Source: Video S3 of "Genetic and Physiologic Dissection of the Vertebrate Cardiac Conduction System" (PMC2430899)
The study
The authors made zebrafish whose heart muscle carries a fluorescent calcium indicator, and use them to map electrical activation of the heart in intact animals at several ages and in mutants.

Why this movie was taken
It is part of the description of normal hearts, here at 100 hours postfertilization (hpf). The fish is live Tg(cmlc2:gCaMP)s878; gCaMP is made only in heart muscle and reports calcium. According to the methods, contraction was stopped with 2,3-butanedione monoxime and single-plane widefield epifluorescence was used. Each pixel was normalized between its own minimum and maximum over the series; white/red means activated (depolarization), black/blue means repolarization. Single panel; the caption places the atrium at left and the ventricle at right. The paper notes that yolk autofluoresces in this line. The methods give 15 ms per frame for 96 hpf hearts, presumably also used here; many frames in the file are repeats, so playback timing is uncertain. No clock or scale bar is visible in the frames supplied.

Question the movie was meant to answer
Where does calcium rise in each cardiac cycle, and by what path and with what timing does the signal spread within and between the chambers?

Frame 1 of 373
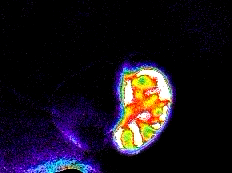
A two-chambered zebrafish heart at 100 hpf is being filmed through its own calcium cycle. Blood enters the thin-walled atrium from the sinus venosus and passes through the atrioventricular (AV) canal to the ventricle, whose wall is by this age forming muscular ridges, or trabeculae. From other work, pacemaker cells near the venous inflow start each beat, gap junctions carry depolarization across the atrium, slow AV myocardium delays it so that the atrium can empty first, and the ventricle then activates quickly. Each action potential opens L-type calcium channels, and gCaMP reports the resulting rise in cytosolic calcium, which lags and outlasts the upstroke of the voltage. Because butanedione monoxime has stopped contraction, signal changes should follow calcium rather than movement, letting the movie trace where activation starts and pauses.

The chambers are in opposite states: calcium is high throughout the ventricle, while most of the atrium beside it is near its minimum. Only the atrial wall nearest the yolk is faintly raised, which could be the last of a fading beat or the first sign of a new one; a single frame cannot tell. The ventricular patchiness may reflect trabeculae, but one frame cannot separate structure from timing either. The signal below the atrium is probably yolk autofluorescence.

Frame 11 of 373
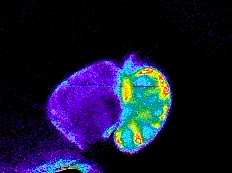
The next beat has begun: a calcium wave crosses the atrium while the ventricle is still recovering from the previous one. Atrial calcium rises first along the wall nearest the yolk, probably the venous inflow side, then spreads toward the ventricle, reaching the ventricle-facing wall last. This fits pacemaker tissue near the sinus venosus exciting atrial cells through gap junctions. The faint signal already present in that wall in the opening frame was therefore the start of this wave, not the end of an earlier one. The atrium rises quickly, levels off, and is just starting to dim.

A short strip of tissue between the chambers, probably AV canal muscle, lights after the inflow side and stays raised. The ventricle shows no new rise; its calcium falls steadily as SERCA and Na/Ca exchange presumably clear it, leaving the outer wall and ridges highest. This is consistent with AV delay. The atrium's weaker signal probably reflects its thin wall, so brightness is not comparable between chambers.

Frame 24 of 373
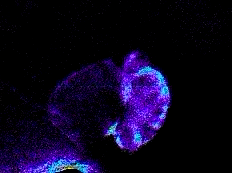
The heart has entered the pause between atrial and ventricular activation: both chambers are clearing calcium, and only the tissue joining them stays strongly raised. Atrial calcium falls smoothly to near its minimum, with the ventricle-facing region dark early and the inflow-side wall among the last to fade. Recovery therefore does not simply retrace activation, though the edge-on wall may also look brighter because more muscle lies in the light path.

The ventricle keeps relaxing from its previous beat. Its calcium drops between the ridges first and stays highest in the outer wall and ridges, which hold their positions throughout, so much of this pattern is probably muscle thickness, not a moving wave. The small outflow end of the ventricle does the opposite: its calcium is still climbing, peaks midway through this interval and only then fades, so it probably fired last in that earlier beat.

The presumed AV strip holds its signal and by the end looks broader and closer to the ventricle. That could be slow conduction advancing through the canal, or slight residual movement. No ventricular upstroke has followed, strengthening the case for AV delay, which butanedione monoxime might lengthen.

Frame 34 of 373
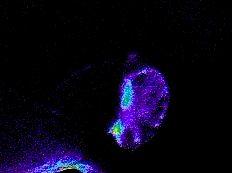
The impulse has crossed the AV junction and the ventricle starts its next beat, ending the delay. First the ventricle finishes clearing calcium, until only thin traces remain in its outer wall and ridges, while the atrium is nearly silent. The presumed AV strip keeps brightening and broadening through this pause, which supports slow AV conduction over leftover atrial signal.

Calcium then appears faintly along the atrium-facing ventricular wall beside the strip. Within a few frames this wall is strongly raised and the ventricular interior is rising too, while the far outer wall and the end nearest the yolk lag. The outflow end keeps fading, so it has not yet joined.

Activation therefore enters from the AV side and crosses the ventricle far faster than the junction. Early interior signal could mean that trabeculae carry the impulse inward quickly, but widefield light also sums the overlying walls. The wall's greater brightness probably reflects its head start, thicker muscle, or both.

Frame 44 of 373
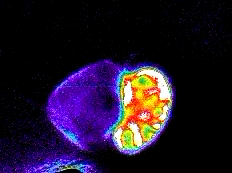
The whole ventricle has now fired, and the atrium has already begun its next beat while ventricular calcium is near its peak. Once past the AV junction, the impulse reaches the far wall almost at once: the outer wall and ridges join the atrium-facing wall within a couple of frames. Calcium then builds everywhere more slowly, probably reflecting continued calcium entry and release plus gCaMP's own lag. The outer wall catches up fully, so the atrium-facing wall's earlier lead was largely a head start. The ridges are again strongest in the same places, supporting thickness as the cause of that pattern. The small outflow patch still shows no rise.

The new atrial wave appears first in the yolk-side wall and spreads through the chamber, with part of the ventricle-facing region still lagging. This repeat strengthens the case for a pacemaker near the inflow. The pacemaker evidently need not wait for ventricular calcium to clear; AV delay probably gives the ventricle time to recover.

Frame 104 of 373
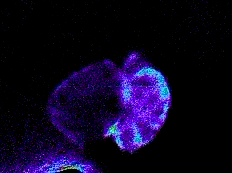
The heart has completed another beat and is again in AV delay: the atrium is nearly silent, ventricular calcium is low, and the presumed AV strip is the most strongly raised tissue. The sequence repeats, with atrial calcium rising first in the yolk-side wall and the strip staying raised as both chambers decay. This strengthens the case for a stable inflow pacemaker and slow AV conduction.

The AV delay is not fixed, however. In this interval the ventricle fires only about 27 frames after the atrium, against about 34 in the first beat, and before its calcium has fallen below roughly 40% of its peak on the display's scale; last time it had almost emptied. The ventricle can evidently be re-excited while well loaded with calcium, and its starting level probably depends on how long the junction holds the impulse.

The outflow tissue joins only after the main ventricle has peaked, so the impulse probably reaches it last. Because the next ventricular beat comes early, the outflow is still raised when the ventricle fires again, dips, and then rises once more at about the same lag behind it. Outflow muscle therefore seems to follow each ventricular beat late, perhaps through slow conduction; slight residual movement is another possibility.

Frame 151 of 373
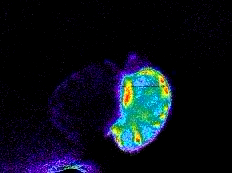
The heart has carried an impulse from inflow to ventricle again, and ventricular calcium is climbing in a new upstroke while the atrium is nearly empty. In between, the ventricle peaks with a silent atrium. A fresh atrial wave then starts in the yolk-side wall as ventricular calcium begins to fall, the AV strip stays raised as both chambers decay, and the ventricle fires again. One ventricular response to this atrial wave fits 1:1 conduction with AV delay, here only about 24 frames. Calcium again remains in the ventricle before its upstroke, so complete clearing is not required for re-excitation.

The outflow tissue rises as the ventricle declines, then fades during the next upstroke, and at the ventricular peak it is almost absent. Its lag behind the ventricle is the same as before even though the atrial beat now falls at a different phase, so the outflow is probably driven from the ventricle, perhaps through slow conduction.

A rounded atrial area beside the ventricle stays the dimmest part of the chamber and rises last, reaching about half the level of its surroundings. It probably lies at the end of the atrial wave and also holds little in-plane muscle, perhaps near the AV opening.

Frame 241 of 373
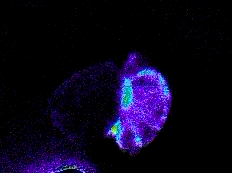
The heart is again at the AV-to-ventricle handoff. The atrium has nearly cleared its calcium, the AV strip is strongly raised, and the atrium-facing ventricular wall has turned from falling to rising while the outer wall is still fading and the interior has only levelled off. That wall was also the first to rise in the preceding beat, so a new ventricular upstroke is starting there on top of leftover calcium.

In that preceding beat, the ventricle starts empty, with the strip active alone before a faint signal appears in the adjoining wall and the whole chamber follows quickly. The strip goes quiet by the ventricular peak, rises again with the next atrial wave and strengthens as the atrium decays, which supports junctional muscle activated once per beat. The outflow again rises late, during ventricular decline.

The ventricle's starting level follows the time it has had to recover: it empties after an interval of about 53 frames between ventricular beats, but keeps roughly a fifth of its peak signal after about 39. The atrium meanwhile beats nearly evenly, every 45 frames or so. The unevenness therefore arises at or beyond the AV junction, whose delay changes from about 32 frames to about 27 between these two beats.

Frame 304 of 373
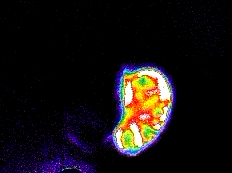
The ventricle has fired again and is near peak calcium, while the atrium's next beat is just appearing as a faint rise in its yolk-side wall. In the preceding cycle the same order holds: the atrium rises as the ventricle declines, the presumed AV strip stays raised as both chambers empty, and the outflow fades late.

This beat shows the ventricle's starting point clearly. The atrium-facing ventricular wall lost nearly all its calcium, then lit again while the rest of the ventricle was still almost empty. The new signal is strongest at the end nearer the strip, but dim tissue separates the two, and the ventricular wall on the strip's yolk side is not yet raised. The impulse therefore seems to have a preferred entry. The link may run out of focus, perhaps around the AV ring.

The whole ventricle then rises much faster than it later clears, fitting rapid gap-junction spread followed by slower calcium removal and gCaMP decay. The previous atrial wave began well into ventricular decline, whereas this one begins near the ventricular peak, because the impulse was held longer at the junction, about 31 frames.

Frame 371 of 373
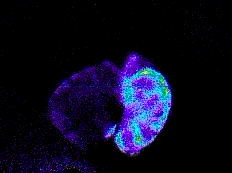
The heart completes one more cycle and ends in the next AV delay, with the atrium nearly cleared, the presumed AV strip still raised and the ventricle clearing its last beat. Before that, the strip is the brightest tissue while both chambers are almost empty. A faint spot then appears in the atrium-facing ventricular wall, and soon the whole ventricle is raised.

The strip's signal shifts toward the ventricle late in the delay, up to where the ventricle's yolk-side lobe later appears. That fits slow conduction through the canal, though residual movement could do the same.

The ventricle empties almost completely before this upstroke, after another long wait at the junction, about 33 frames. This fits the earlier beats: long waits let ventricular calcium clear, and short ones leave some behind. The variable starting level probably comes from a changing AV interval, not from muscle that clears calcium differently from beat to beat.

Calcium thus repeatedly follows one path: inflow-side atrium, AV junction with a pause, ventricle almost at once, outflow last. The delay probably lets the atrium empty first in a beating heart.

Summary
The heart runs a repeating relay: inflow muscle starts each beat, the atrium conducts it, the AV junction holds it back, and the ventricle then fires almost at once. gCaMP reports the calcium that each action potential brings into the muscle. Nine atrial upstrokes appear, near frames 2, 44, 84, 129, 174, 219, 264, 308 and 353. One ventricular upstroke follows each of the first eight, near frames 34, 66, 110, 149, 204, 241, 292 and 339; the recording ends before the ninth.

In the first full cycle the ventricle clears an earlier beat while the atrium fires and empties (frames 1–24). The presumed AV strip stays raised until the ventricle fires, by about frame 34, and the next atrial beat begins near ventricular peak (frame 44). The outflow rises last, during ventricular decline. The atrium beats nearly evenly, every 41–46 frames, but ventricular intervals range from about 33 to 53 because the AV delay changes. After short intervals the ventricle fires again before its calcium has cleared. AV delay probably gives the atrium time to empty in a contracting heart, something this arrested heart cannot show.

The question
The movie answers this largely for order, less for path and absolute time. Calcium rises first in the yolk-side, probably inflow, atrial wall and reaches the ventricle-facing atrium last (frames 1–11, 44, 304). It persists in the AV strip while both chambers empty (24, 104), then appears in the atrium-facing ventricular wall. In all eight beats that wall leads the rest of the ventricle by about half a recorded image; the interior, far wall and yolk-side lobe follow too closely together to order. The interval from atrial to ventricular half-rise is about 24–34 frames, or 53–84% of the cycle, and butanedione monoxime may lengthen it. Slow AV canal muscle is known from 48 hpf (PMC8371477), and voltage imaging at 4 days also shows slow AV spread and a rapid ventricle (PMC4161048).

Each recorded image is shown two or three times in a fixed pattern, so intervals can be compared, but real time stays uncertain. If each distinct image took 15 ms, a cycle of about 18 images would last 0.27 s, about twice the mean rate of 104 beats per minute reported for a small group of 4-day fish in another study (PMC4161048). Widefield light sums overlying muscle, differences in muscle thickness prevent comparing calcium amounts, and gCaMP lags voltage.

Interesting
1. The ventricle first lights in its atrium-facing wall, separated from the AV strip by dim tissue (frames 34, 201, 291, 339). The impulse may enter by a preferred muscular route, or the link may lie out of focus. I am confident of the early site, unsure of the route. Fast light-sheet voltage imaging, then laser ablation of that link, would test it.

2. The outflow rises while the ventricle declines and is lowest around the ventricular upstroke and peak. It half-rises about 17–20 frames after the ventricle in all eight beats, whatever the atrial phase. I am confident it follows the ventricle. Slow, weakly coupled muscle could explain this, as could residual movement tied to the ventricular beat. Voltage mapping with a calcium-insensitive reference fluorophore would separate them.

3. The AV interval varies from beat to beat (about 34, 27, 27, 24, 32, 27, 31 and 33 frames) while the atrium stays nearly regular. Lost images could not do this alone, because the ventricle is at different stages of its cycle when successive atrial waves begin. Junctional conduction may fluctuate under the drug or light. Alternatively, a junctional or ventricular pacemaker may be only loosely tied to the atrium; the 4-day ventricle can pace itself when the atrium is silenced (PMC4161048). I am confident of the variation, not of its cause. Optogenetic pacing of the atrium at fixed rates, with varied drug dose and illumination, would show whether the ventricle follows.

